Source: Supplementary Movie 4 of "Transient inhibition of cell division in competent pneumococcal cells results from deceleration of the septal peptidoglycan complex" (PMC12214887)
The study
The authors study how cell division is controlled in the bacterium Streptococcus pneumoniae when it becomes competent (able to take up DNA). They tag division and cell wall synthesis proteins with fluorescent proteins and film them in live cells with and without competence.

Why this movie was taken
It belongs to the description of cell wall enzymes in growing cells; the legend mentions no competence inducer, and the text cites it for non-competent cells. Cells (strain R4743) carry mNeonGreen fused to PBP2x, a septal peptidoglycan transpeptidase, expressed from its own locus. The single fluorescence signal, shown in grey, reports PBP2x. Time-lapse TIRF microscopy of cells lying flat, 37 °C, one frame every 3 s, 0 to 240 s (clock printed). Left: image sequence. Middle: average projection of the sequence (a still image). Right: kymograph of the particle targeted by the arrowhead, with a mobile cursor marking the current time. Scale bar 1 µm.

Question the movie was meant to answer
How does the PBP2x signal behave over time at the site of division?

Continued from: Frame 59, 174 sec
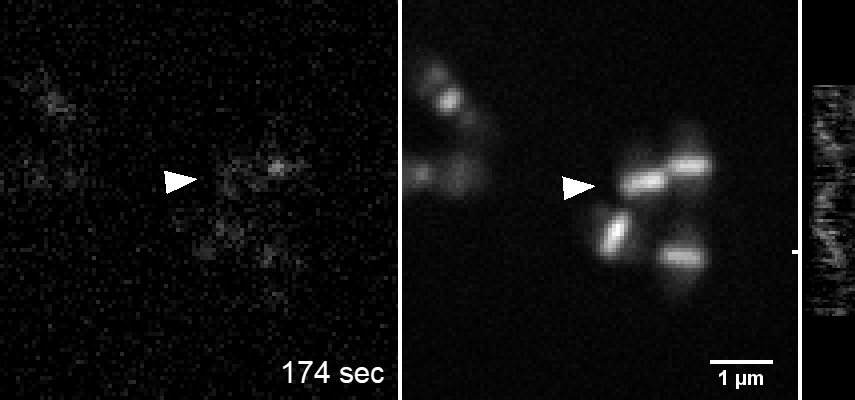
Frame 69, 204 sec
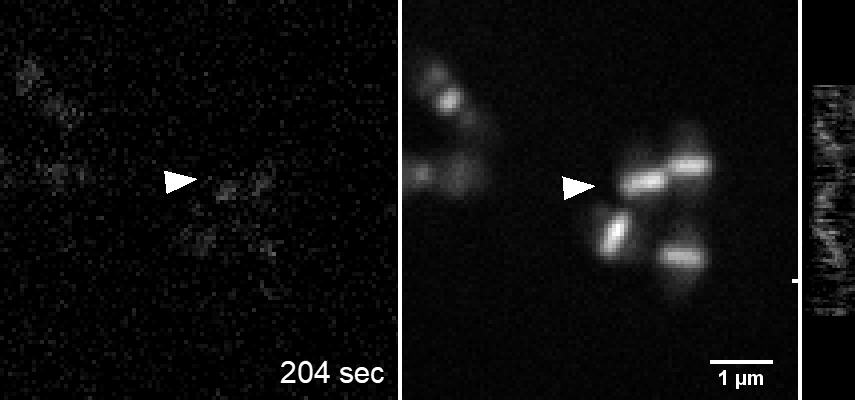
PBP2x returns to the arrowed septum late in this interval, as a cluster that holds its place. That septum is nearly empty at 180 s and carries only scattered signal at 183 s. A compact cluster sits on the arrowhead side by 189 s and stays there, within about 100 nm, through 204 s, where steady synthesis-driven movement would have added about 300 nm. It is probably paused, or replenished by molecules that replace one another there. A second cluster, about 400 nm away at 195 s, joins it in a brighter band at 198 s, signal peaks mid-arc at 201 s, and both ends remain faintly marked at 204 s, so several complexes share the arc.

The neighbouring septum ends its run. Its cluster rests near the end facing the arrowed septum through 180 s, broadens at 183 s, and most of its signal is gone by 192 s, through release, bleaching or exit from the TIRF layer. The tilted septum recovers by 180 s while the arrowed one stays dark, so its loss at 174 s was reversible. The septum below brightens at 189 s, with signal stretching obliquely off the septal line, as membrane diffusion or cell tilt might produce. All four nearby septa are faint by 204 s, consistent with bleaching plus defocus.

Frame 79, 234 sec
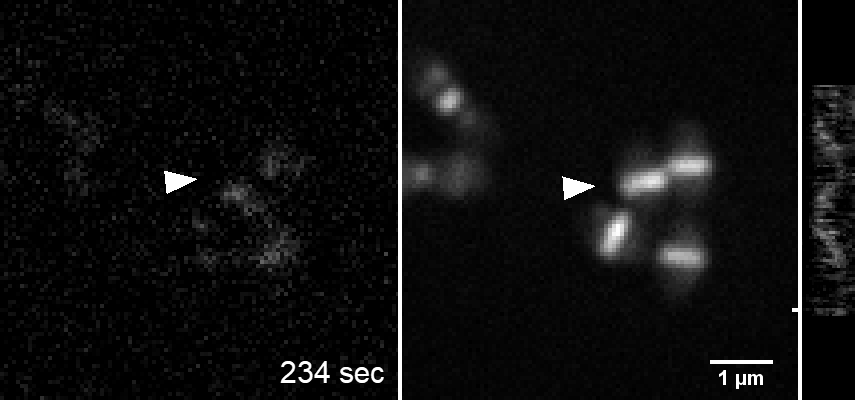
PBP2x in the arrowed septum shifts its weight away from the arrowhead side, where it had held until 204 s. By 210 s the brightest cluster lies about 500 nm away, near the opposite end, with weak signal left behind. That is several times what synthesis-driven movement would cover in 6 s, and both ends were already faintly marked at 204 s, so the far cluster probably gained signal while the first faded. The far cluster stays put through 216 s, but the arc is nearly empty by 219 s. PBP2x then regathers between these positions, nearer the arrowhead, at 225 s and holds within about a pixel through 234 s, where a steady run would add about 180 nm, as if paused or replenished in place.

The neighbouring septum stays almost dark from 204 to 231 s, and the tilted and lower septa are also weak at 219 s, so focus or bleaching probably contributes. The lower septum brightens at 225 s, and the tilted septum gains a bright cluster toward its far end at 228 s, but only scattered spots remain there by 234 s. These recoveries cannot come from bleached molecules: detectable PBP2x still reaches these septa, or returns to the TIRF layer.

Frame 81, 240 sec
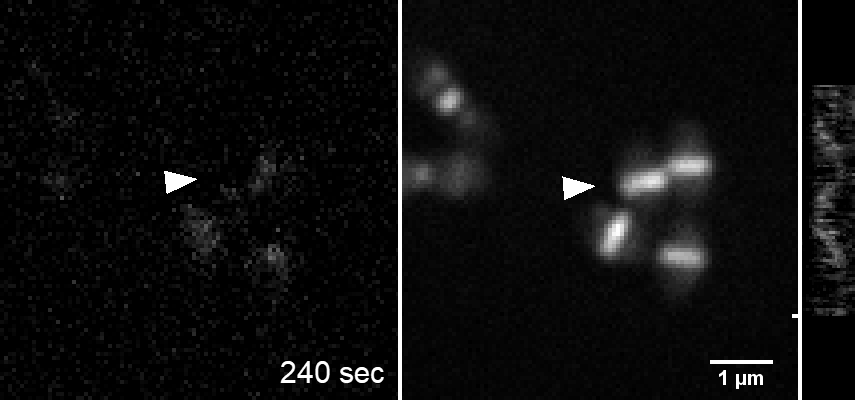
PBP2x in the arrowed septum tightens into a bright cluster at 237 s, its peak roughly 100 nm nearer the arrowhead, then almost disappears by 240 s. That shift is too brief to call a run, and the residue left in place suggests loss of signal through release, bleaching or exit from the TIRF layer rather than travel.

The tilted septum gains PBP2x meanwhile, but by 240 s it is a broad patch spread across the septal line, probably from membrane diffusion, defocus or cell tilt. The septum below condenses to a weak spot, and the distant group nearly fades.

Over 240 s, PBP2x remained associated with these division sites, but its clusters moved, paused, faded and re-formed. The neighbouring septum, whose pattern the printed kymograph follows, gave the longest runs: toward the arrowed septum at 54–90 s, back at 96–117 s and toward it again at 156–174 s, at roughly 10–17 nm per second. The arrowed septum gave shorter, faster shifts in both directions, near 23–33 nm per second. Together these fit bidirectional processive movement around the ring, as expected during wall synthesis. Overlapping clusters and noise limit confidence in any single run, and the movie does not test what drives it.

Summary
Pneumococci divide by building a cross-wall at midcell, where PBP2x crosslinks septal peptidoglycan. In earlier work it acts with the polymerase FtsW and moves around the division ring as wall is made (PMC6386697). Here PBP2x marked several division sites from 0 s and kept returning to them while its arrangement changed within seconds. The neighbouring septum, beside the arrowed one, gave the longest runs and is the one whose pattern the printed kymograph matches. Its PBP2x moved toward the arrowed septum at 54–90 s, back at 96–117 s, rested near the far end at 135–150 s and moved toward the arrowed septum again at 156–174 s, at roughly 10–17 nm per second. The arrowed septum gave a slow shift away from the arrowhead at 15–33 s, then shorter, faster candidates toward it at 57–69 s, away at 78–84 s and toward it at 96–105 s, near 23–33 nm per second. It also showed two clusters at 69 s, clusters that held their place at 189–204 s and 225–234 s, and a nearly empty arc at 180, 219 and 240 s. Septa often changed out of step, so the behaviour is partly local. Overall signal near the arrowed septum fell to about a third by the end, probably through bleaching and focus change.

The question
PBP2x stays associated with the division site but is dynamic there: clusters travel along the septum in both directions, pause, fade and re-form. Persistence and rearrangement are clear (compare 0, 36, 66 and 153 s, and the narrow bands in the average projection). Bidirectional directed movement is supported best by the neighbouring septum's three alternating runs, which are the slanted stretches of the kymograph, and by opposite travel in the arrowed and neighbouring septa at 96–105 s, which a shift of the whole field cannot produce. Overlapping clusters, weak frames and steps near one pixel still prevent proof that one complex makes each run. Larger jumps, as at 33–36 and 204–210 s, suggest clusters replacing one another. The movie does not test whether wall synthesis drives the motion, and speed alone cannot decide: earlier work found about 22 nm per second for PBP2x and 32 for FtsZ, with overlapping spreads (PMC6386697).

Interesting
First, runs go both ways along one septum, and two clusters sometimes share an arc (69 and 171 s). Complexes may build wall independently in opposite directions. Confidence is moderate for both several clusters and opposed runs. Sparse single-molecule labelling in upright cells, showing the whole ring, would test this.

Second, clusters hold their place for 9–15 s between movements. They could be stalled complexes awaiting substrate or a partner, sites refilled by new molecules, or clusters at the side of the ring where travel is foreshortened. Confidence is moderate that the position holds, low for the cause. Single-molecule dwell times with and without FtsW activity or lipid II supply would separate these.

Third, PBP2x spreads off the septal line when septal signal weakens (66, 105 and 240 s), and dim septa later recover. This may reflect exchange with a membrane-diffusing pool; earlier tracking did see some PBP2x moving rapidly around the cell (PMC6386697). Confidence is low here, because defocus looks similar. Focus-locked imaging with a membrane marker, faster tracking and photobleaching recovery would test it.

